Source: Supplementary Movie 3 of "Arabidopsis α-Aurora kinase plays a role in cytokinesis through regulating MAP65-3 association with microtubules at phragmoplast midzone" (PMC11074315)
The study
The authors work on cell division in Arabidopsis thaliana. They study the α-Aurora kinases (AUR1 and AUR2) and the microtubule cross-linker MAP65-3, using mutants and fluorescent fusion proteins in living and fixed cells.

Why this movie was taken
It is the control for a comparison with the same fusion protein in a map65-3 mutant (Supplementary Movie 4). The plant is an aur1 aur2 double mutant carrying GFP-AUR1 under its own promoter, which serves as the complemented control. The single grey channel should be GFP-AUR1, so brightness reports where AUR1 is; microtubules, DNA and membranes are not separately marked. According to the methods, live imaging used root meristem cells of 5-day-old seedlings on a confocal microscope with a 100x objective. There is one panel. The printed clock runs from -19:40 to 46:40, apparently minutes:seconds, which gives about 20 s per frame over 200 frames; what time zero marks is not stated. No scale bar is visible in the two frames checked.

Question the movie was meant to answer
Where is GFP-AUR1 in the cell, and does its location change as the cell divides?

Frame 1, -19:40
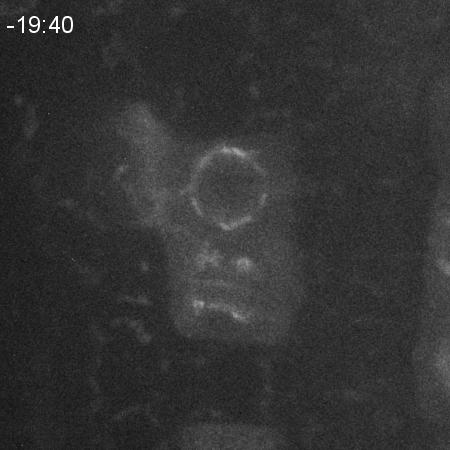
Root meristem cells divide without centrosomes. In other work, microtubules gather around the nucleus before mitosis and form a bipolar spindle after nuclear envelope breakdown. A phragmoplast, two opposed microtubule arrays, then builds the cell plate from the centre outward, with MAP65-3 cross-linking the antiparallel overlaps at its midzone. α-Aurora kinases phosphorylate spindle and phragmoplast proteins, so where AUR1 sits limits which substrates it can reach. Here GFP-AUR1 replaces the missing AUR1 and AUR2, and the movie asks whether the kinase relocates as division proceeds, as the baseline for the map65-3 mutant.

At this moment the central cell still has an intact nucleus, and AUR1 is concentrated at its rim: a thin, patchy ring, strongest at two opposite ends, around a darker interior. That fits prophase, when AUR1 forms polar caps on the nucleus in fixed root cells [PMC12012799], so the brighter ends are probably future spindle poles. Envelope and perinuclear microtubules cannot be separated with this marker. A diffuse cytoplasmic pool sets this region above most neighbours, probably because AUR1 is expressed around mitosis. In the cell below, two AUR1 bands face each other across a faint transverse line. In fixed cells AUR1 gathers beside the facing surfaces of the daughter nuclei during cytokinesis [PMC12012799], so this neighbour is probably already building its cell plate.

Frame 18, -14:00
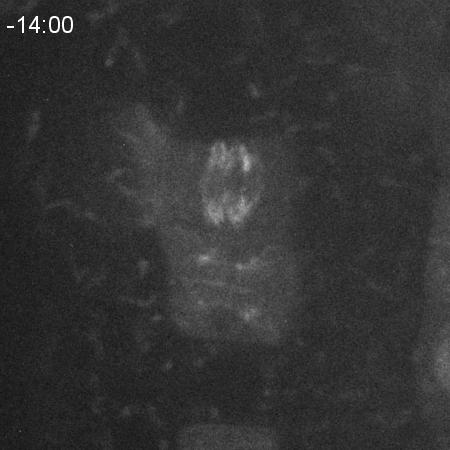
The central cell has moved from an intact nucleus to a bipolar spindle, and AUR1 has moved from the nuclear rim onto it. The nucleus first narrowed to little more than half its width by about -16:20 while its pole-to-pole length stayed the same, probably squeezed by microtubules gathering along its sides. The interior began to brighten at about -17:00, AUR1 appeared there in inward-pointing bundles by -16:00, and two opposed half-spindles had formed by -15:00. This sequence fits envelope breakdown around -17:00 to -16:00, though no envelope marker confirms it. The bright rim ends became the spindle ends, supporting the earlier guess. Each pole is broad, with several bundles, as expected without centrosomes. The dim zone between the halves is probably where unlabelled chromosomes are gathering, so this is prometaphase or early metaphase. AUR1 here could phosphorylate spindle microtubule-associated proteins, but the movie shows only location.

In the cell below, the two bands still flank the transverse line. The lower one has lost most of its near-side half but keeps its far-side spot, so AUR1 there is clearing unevenly.

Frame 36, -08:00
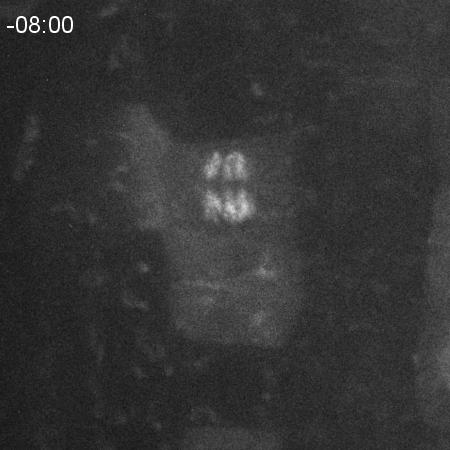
The spindle has matured from a loose, elongated array into a compact metaphase-like one, and AUR1 has stayed on its two halves. Most of the compaction came early: by about -12:20 the halves had closed in and the spindle was roughly a tenth shorter, reaching about 15% by -08:00. Around -11:00 it looked skewed and uneven, with its centre partly filled by AUR1-bearing fibres, either rocking or partly leaving the focal plane. From about -09:00 AUR1 condensed into thick bundles ending on both sides of a narrow, straight dark band.

That band is probably the aligned chromosomes, and the bundles probably kinetochore fibres, where AUR1 is found at metaphase in fixed cells [PMC12012799]. Nothing yet indicates anaphase. AUR1 shows no enrichment in the band, unlike β-Aurora AUR3, which marks centromeres in other work; this position favours microtubule-associated substrates.

In the cell below, both near-side patches were lost by about -12:40, while the two far-side spots shifted outward and stayed, with the transverse line between them. This one-sided pattern fits a phragmoplast that has finished on the near side first and persists on the far side.

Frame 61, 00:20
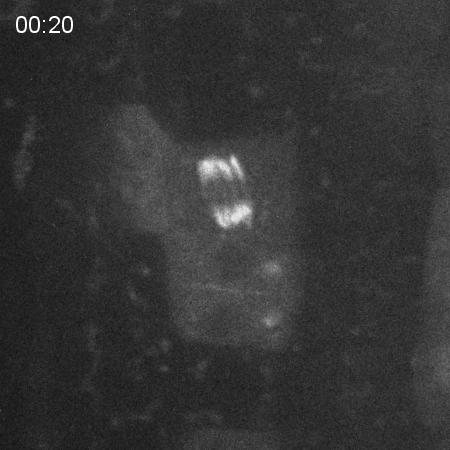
The cell has waited in metaphase and then entered anaphase. Until about -00:40 AUR1 stayed on two half-spindles facing a narrow dark band, so the aligned state lasted about eight minutes, presumably until the spindle checkpoint was satisfied. From -02:20 its bundles became fewer and more separate, and the axis began to tilt.

Between -01:00 and 00:20 the dark centre nearly tripled in width. The outer spindle ends moved about 15% farther apart, and the half-spindles shortened by about as much in total. Chromatid separation therefore seems to combine anaphase A, in which kinetochore fibres shorten, with spindle elongation (anaphase B) in roughly equal parts, taking AUR1's outer ends as the poles. Time zero probably marks its onset. AUR1 remains on the shortened fibres and looks brighter, perhaps because it is packed into less length. Faint AUR1-bearing strands still span the gap, probably interzonal microtubules that could contribute to the phragmoplast. AUR1 has not yet concentrated at the midzone.

In the cell below, the two far-side spots and the transverse line between them persist, as expected for a cell late in cytokinesis.

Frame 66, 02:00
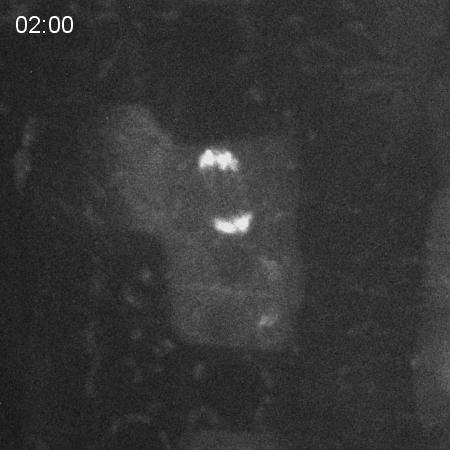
The cell has nearly completed poleward chromosome movement, and AUR1 has stayed with the shortening half-spindles, ending as two compact polar caps. The separate bundles merged while the dim interzone widened by another three quarters, slowing gradually rather than stopping. The outer ends moved apart by about a fifth, which accounts for roughly two thirds of this widening; shortening of the AUR1-bearing fibres supplies the rest. After the mixed start, spindle elongation (anaphase B) therefore probably dominates now. The unlabelled chromatids presumably lie along the inner faces of the caps.

AUR1 has become more intense in the caps, but its total amount on the spindle has not increased in this section. That fits AUR1 staying on polar microtubules that shorten and crowd together, and gives no sign of fresh recruitment. The faint interzonal strands persist but thin out by 02:00, and no midzone band has formed. AUR1 is therefore still mostly separated from the future phragmoplast midzone, where MAP65-3 is known to act.

In the cell below, the transverse line and flanking spots persist, the upper spot becoming more diffuse.

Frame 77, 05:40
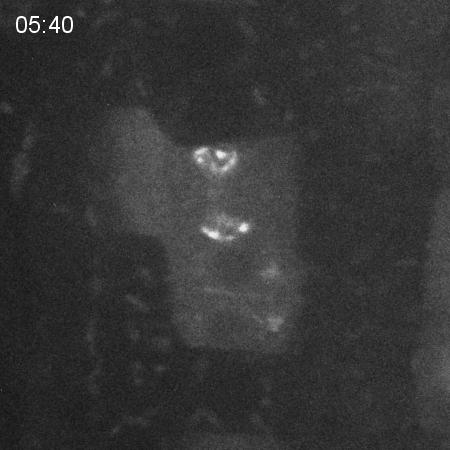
The cell has passed from late anaphase into telophase, and AUR1 has begun to leave the polar caps and outline the two daughter nuclei. Until about 03:40 the caps stayed compact and moved only slightly farther apart, so chromosome segregation was essentially over. From 04:20 a faint AUR1 signal appeared on their inner, midzone-facing sides, and by 05:00 to 05:40 the caps had broken into patchy rims around darker interiors. The upper rim is nearly closed, while the lower is still strongest on its polar side.

The dark interiors are probably chromatin, with AUR1 spreading around it as the nuclear envelope re-forms. AUR1 could sit on the envelope or on perinuclear microtubules, the same ambiguity as in prophase. The remaining bright spots may be remnants of the caps. The loss of cap brightness suggests that disassembling polar microtubules release AUR1, though degradation could contribute.

Only a faint haze lies between the nuclei, with no midzone band, so clear AUR1 recruitment to the phragmoplast is not yet visible.

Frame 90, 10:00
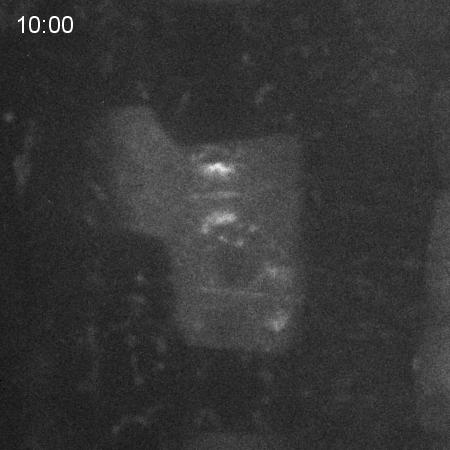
The cell is now in cytokinesis, and AUR1 has relocated from the polar sides of the daughter nuclei to their facing sides and weakly to the division midzone. The rims first became more even, then their polar arcs faded while AUR1 built up on the sides facing the midzone, the upper nucleus leading and the lower following by about 07:40. As AUR1 left the caps and rims, the cell's cytoplasm brightened while that of the cell below hardly changed, so much of the kinase was probably released rather than degraded. The facing-side pool resembles that of TPXL3, an α-Aurora partner that sits at or beyond the phragmoplast ends facing the daughter nuclei [PMC12012799]; selective recruitment there or to the re-forming envelope could explain the shift.

By 06:40 a faint transverse band had appeared midway between the nuclei, at places looking double by about 08:00, and by 10:00 it was about a third longer than at 08:20. It probably marks the phragmoplast midzone or young cell plate beginning to expand outward. This is the first clear AUR1 signal where MAP65-3 is known to act, though their dependence is untested in this cell.

The new band resembles the persistent line in the cell below, strengthening the view that it marks a recent cell plate there.

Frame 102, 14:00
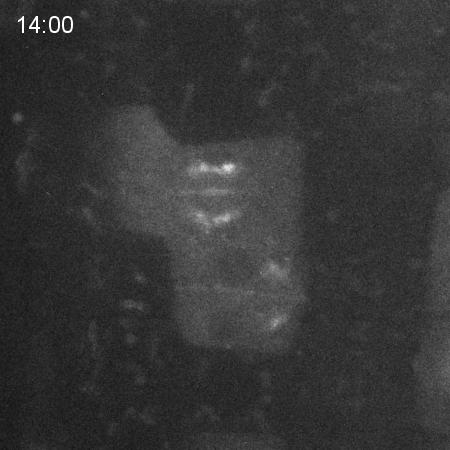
The phragmoplast is probably expanding outward, and AUR1 beside the two daughter nuclei is spreading with it. The last AUR1 on the polar sides fades by about 12:00 to 12:40, while the bands facing the midzone widen by roughly 40% without moving apart. By 13:20 both are thinner in the middle, and at 14:00 each still has two stronger flanks.

In other work, the array disassembles centrally and grows at its edge, so an optical section through the resulting ring would show paired patches, as here. AUR1 need not sit on the microtubules themselves: its partner TPXL3, which shares its pattern in fixed root cells, lies at or beyond the ends facing the nuclei and overlaps little with microtubules [PMC12012799]. Something flanking the phragmoplast, or the nuclear envelope, is therefore as likely a site.

The midzone signal stays weak, but extends slightly farther sideways and remains strongest centrally. AUR1 is therefore probably retained on the young cell plate even as the flanking bands thin there. Most localized AUR1 still lies beside the nuclei, so the midzone pool remains minor.

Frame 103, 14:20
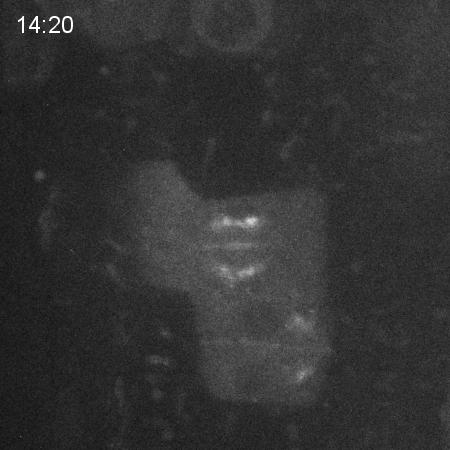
The dividing cell did not visibly change its AUR1 pattern in these 20 seconds. The two bands beside the daughter nuclei keep their spacing, their stronger flanks and thinner middles, and the weak midzone line stays the same length and strongest centrally. The whole tissue shifts together, neighbours included, so this is a move of the field and not cell migration or spindle movement. The lack of change shows that the paired-flank pattern outlasts a single frame, which fits gradual phragmoplast expansion over minutes but does not separate microtubules from nuclear envelope as AUR1's site.

The shift brings in other AUR1-expressing cells beyond the upper daughter. In one, AUR1 forms a broad, diffuse rim around a darker, roughly nucleus-sized interior; only part of it is in view. It is probably an unbroken nucleus surrounded by cytoplasm rich in AUR1, perhaps in G2, and lacks the thin, sharp rim the central cell had before mitosis. Whether it has two brighter poles cannot be judged, because the far end lies outside the field.

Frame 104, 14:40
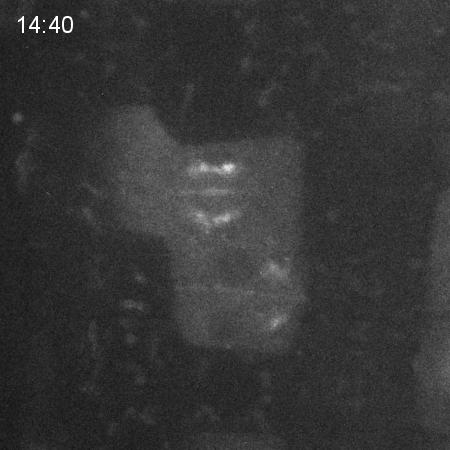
Nothing new can be read about the dividing cell here, because the image labelled 14:40 is an exact repeat of the one from 14:00. Its bands, flanks and midzone line therefore match that moment by copying and say nothing about how stable AUR1 is, and the apparent return of the tissue is not a movement.

The repeated view does show the layout of the division. If the straight edge of the cell below also marks this cell's side wall, the midzone line has almost reached that wall, while its other end is still about a third of the cell's width from the opposite one. The young cell plate would then reach the near side first, but without a membrane marker this remains a guess.

The diffuse cell off to the side is not newly raised: its AUR1 signal has been there since the start of the movie, without a resolved spindle, so its stage is unclear.

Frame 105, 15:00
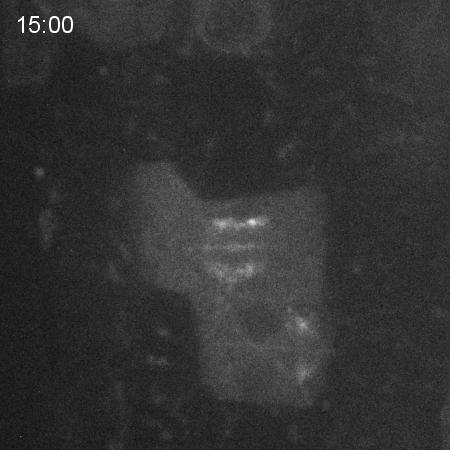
The phragmoplast is probably widening while the two daughter nuclei keep their distance. AUR1's bands beside both nuclei are about a fifth wider than at 14:20, the last new view, so the change took about 40 seconds. That is the direction expected if the array is lost centrally and added at its edge. The lower band became dimmer and more diffuse as a spot in the cell below sharpened, so a slightly different optical plane could explain part of the change. The midzone line shows no clear lengthening or brightening, so AUR1 has not visibly moved onto the young cell plate.

The nucleus beyond the upper daughter is in view again. The part of its AUR1 rim inside the field still surrounds a darker interior and shows no spindle, so no entry into mitosis is visible. In the cell below, a round, AUR1-poor area is clearer; it could be a nucleus or a vacuole.

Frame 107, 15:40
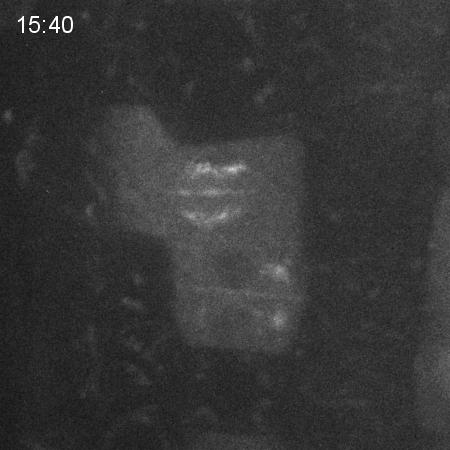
The phragmoplast keeps widening and the midzone pool of AUR1 is growing, as expected if the young cell plate is expanding toward the side walls. The line between the daughter nuclei lengthens mainly at its near-side end and brightens by about a quarter by 15:40, while its far end stays in place. It remains brightest near its centre, with a second bright patch toward the nearer side, so AUR1 probably persists on the older plate while also marking newer parts. A sharper focal plane could exaggerate the growth.

The bands beside the nuclei keep their spacing, and the upper one widens by roughly another tenth while the lower holds its new width. The spreading seen at 15:00 has therefore lasted and was not only focus. The lower band now forms a crescent cupped toward the midzone, a shape that microtubules or nuclear envelope could both produce.

In the cell below, the transverse line crosses nearly wall to wall, with a spot on each side, strengthening the reading of a recent cell plate. The spots could be late phragmoplast remnants, though their long persistence makes this uncertain.

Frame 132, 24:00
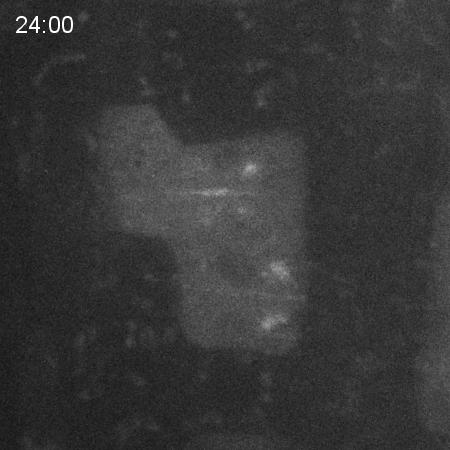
Cytokinesis is probably in its late stage, and AUR1 has left most of its sites beside the daughter nuclei while building up on the division midzone. The bands first widened further; the far-side flank beside the upper nucleus moved outward until about 18:20, then stopped. The lower band broke apart by 19:40 and the upper one lost its middle by 21:20. By 24:00 the near-side flanks had almost gone, leaving a bright spot above the plate and a faint one below it on the far side.

This order fits a phragmoplast clearing from its centre, then from the near side. By about 16:20 the midzone line's near end had reached roughly the level of the near side wall, supporting the guess that the plate arrives there first. Its far end stalls about a third of the cell's width short of the opposite wall. Fading patches of nuclear-envelope AUR1 remain possible.

The line also brightens by about a fifth until 18:20 and then holds, brightest centrally, so AUR1 accumulates on the older plate and not at the growing edge. A line with paired spots on one side now resembles the pattern in the cell below, strengthening the recent-division reading there, although those spots have persisted throughout.

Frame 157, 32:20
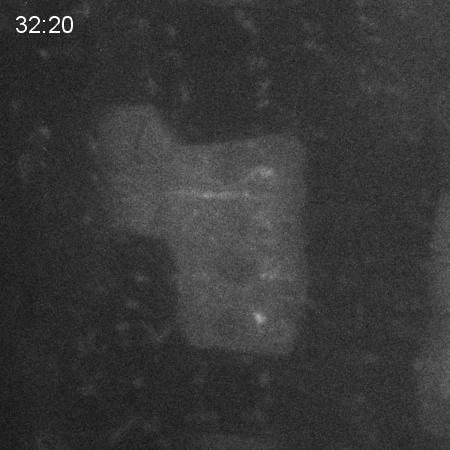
The dividing cell is probably finishing cytokinesis slowly on its far side, while AUR1 starts to thin on the older plate. The remaining AUR1 spot by the upper daughter moves gradually toward the far side wall, covering about a third of the remaining distance while the wall stays put, so its outward movement has resumed. Its partner below drifts the same way and is nearly gone by 32:20. A faint near-side patch by the upper daughter reappears briefly around 26:20 to 28:00, through focus or a short return of AUR1. The paired, wall-directed shift fits AUR1 following the edge of a last, lopsided phragmoplast segment; AUR1 sliding along the nuclear envelopes is an alternative.

The midzone line's far end does not advance. Its centre dims by nearly a fifth, and its near-side end loses about half its AUR1 and shortens. The diffuse cytoplasmic AUR1 keeps rising meanwhile, so release from the maturing plate is more likely than bleaching.

In the cell below, the spots shift away from the side wall, the upper one fades, and the transverse line is barely visible by 32:20. This supports an ending division there, but inward movement argues against an expanding phragmoplast and suggests AUR1 near the daughter nuclei.

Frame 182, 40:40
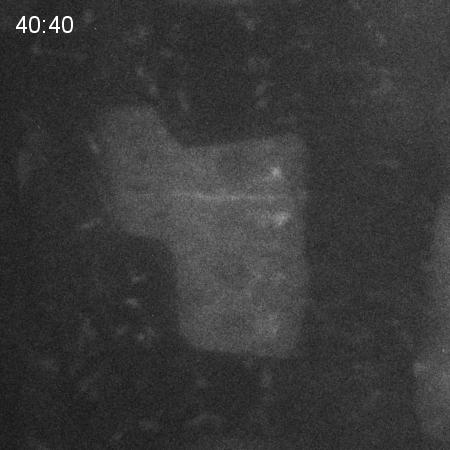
The young cell plate is now extending toward the far side wall, and AUR1 stays paired on both sides of its advancing end. After its long stall, the midzone line's far end advances between about 32:20 and 36:20, closing more than half of the gap to the wall, and then holds while that new part brightens. From then on it passes between the two AUR1 spots and is faintly traceable close to the wall. AUR1 dims further on the older plate and its near end has largely gone, while cytoplasmic AUR1 is still rising or steady, so release probably continues.

The lower partner spot was not finished at 32:20: it reappears by 35:00 and is brightest from 36:20 to 39:20, through renewed AUR1 accumulation or a return to focus. The upper spot reaches its position near the wall by about 34:00 and then barely moves, while the lower one catches up by 40:00. Both keep their distance from the plate, as the flanks of a last phragmoplast segment would, although nuclear-envelope AUR1 is not excluded.

In the cell below, the AUR1 spots spread and fade to haze while two round, AUR1-poor areas remain, perhaps daughter nuclei after division.

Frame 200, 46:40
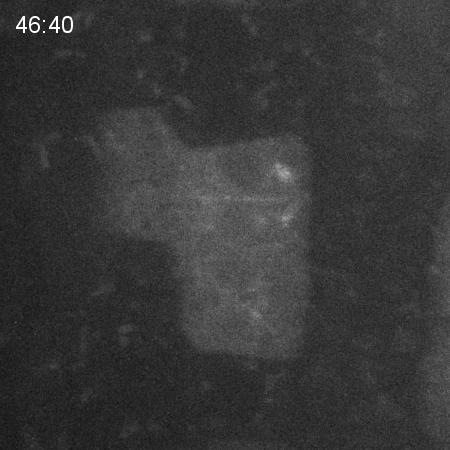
The dividing cell has reached a late, slow stage of cytokinesis, and AUR1 continues to leave the older cell plate while persisting in the pair of spots near the far wall. The midzone line fades, with its near-side part almost lost by 46:40, so AUR1 release from the maturing plate is probable, though bleaching may contribute. The upper spot fluctuates, then ends brighter and larger, so bleaching alone cannot explain the pattern; local accumulation or focus could.

Both spots shift sideways, but the wall shifts almost as far, so their net approach has nearly stopped. They keep their distance from the plate, as a last phragmoplast segment would. However, the upper spot borders an AUR1-poor area, probably the daughter nucleus, and its brightening without clear advance keeps perinuclear AUR1 possible. Complete attachment of the plate is not shown.

In the cell below, a small streak of AUR1 appears, of unclear identity, while the two AUR1-poor areas become harder to distinguish.

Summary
Plant cells divide without centrosomes: a spindle separates the chromosomes, then a phragmoplast builds the cell plate outward. GFP-AUR1 moves between these structures. At -19:40 it rims an intact nucleus, strongest at two opposite ends. Those ends become spindle poles as the nuclear envelope probably breaks down (-17:00 to -16:00). AUR1 then occupies both half-spindles, leaving a dark band, probably aligned chromosomes, from about -09:00 to -00:40. Anaphase begins near time zero, combining fibre shortening with strong spindle elongation, and by 02:00 AUR1 forms compact polar caps. From 04:20 to 05:40 it spreads around the daughter nuclei. A weak midzone line appears by 06:40, and by 07:40 AUR1 has built up on the midzone-facing sides of the nuclei while the cytoplasm brightens, as if kinase were released. From 10:00 to 18:00 the line and the flanking bands widen and the line strengthens. The bands then clear from their middles and the near side, leaving paired spots that move toward the far wall. The line's far end stalls until about 32:20, then advances by 36:20. By 46:40 the older plate has lost much of its AUR1; complete attachment is not shown.

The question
Yes: GFP-AUR1 changes location repeatedly as the cell divides. It moves from the nuclear rim (-19:40) to the half-spindles, the polar caps (02:00), the daughter-nucleus rims (05:40), then the facing sides of those nuclei plus the division midzone (14:20, 15:40). Late on, it is on a fading plate line and paired spots near the far wall (46:40). The movie answers this clearly for the overall sequence, but only partly for the exact structures. Without microtubule, membrane or DNA markers, it cannot separate nuclear envelope from perinuclear or distal phragmoplast sites, or midzone microtubules from cell plate. It follows one cell closely. In the single map65-3 cell of Movie 4, AUR1 also forms polar caps, facing bands and a midzone line, so reaching the midzone does not appear to require MAP65-3; amounts and timing would need more cells.

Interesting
First, most localized AUR1 during early cytokinesis lies beside the daughter nuclei, with a weaker midzone pool. In fixed root cells AUR1 shares this pattern with its partner TPXL3, which lies at or beyond the phragmoplast ends and overlaps little with microtubules [PMC12012799]. The two pools may therefore be held by different partners. The pattern is clear, its structural basis uncertain; imaging AUR1 with tubulin and nuclear-envelope markers, with brief microtubule depolymerization, would test it.

Second, cytokinesis looks lopsided: AUR1 clears on the near side by 24:00, while paired spots remain on the far side to 46:40. The cell below shows the same one-sided loss from about -12:40, so neighbours may share a bias. The paper's control cell with labelled MAP65-3 and microtubules (Movie 9) also finishes one side long before the other. I am moderately confident; three-dimensional imaging of many cells with a membrane marker would test it.

Third, the brighter ends of the prophase rim became the spindle poles. AUR1 may mark or help establish the axis before envelope breakdown. Loss of TPXL3 delocalizes AUR1 and gives spindles without recognizable poles [PMC12012799], but causation by AUR1 is a guess; tubulin co-imaging and acute Aurora inhibition in prophase could test it.

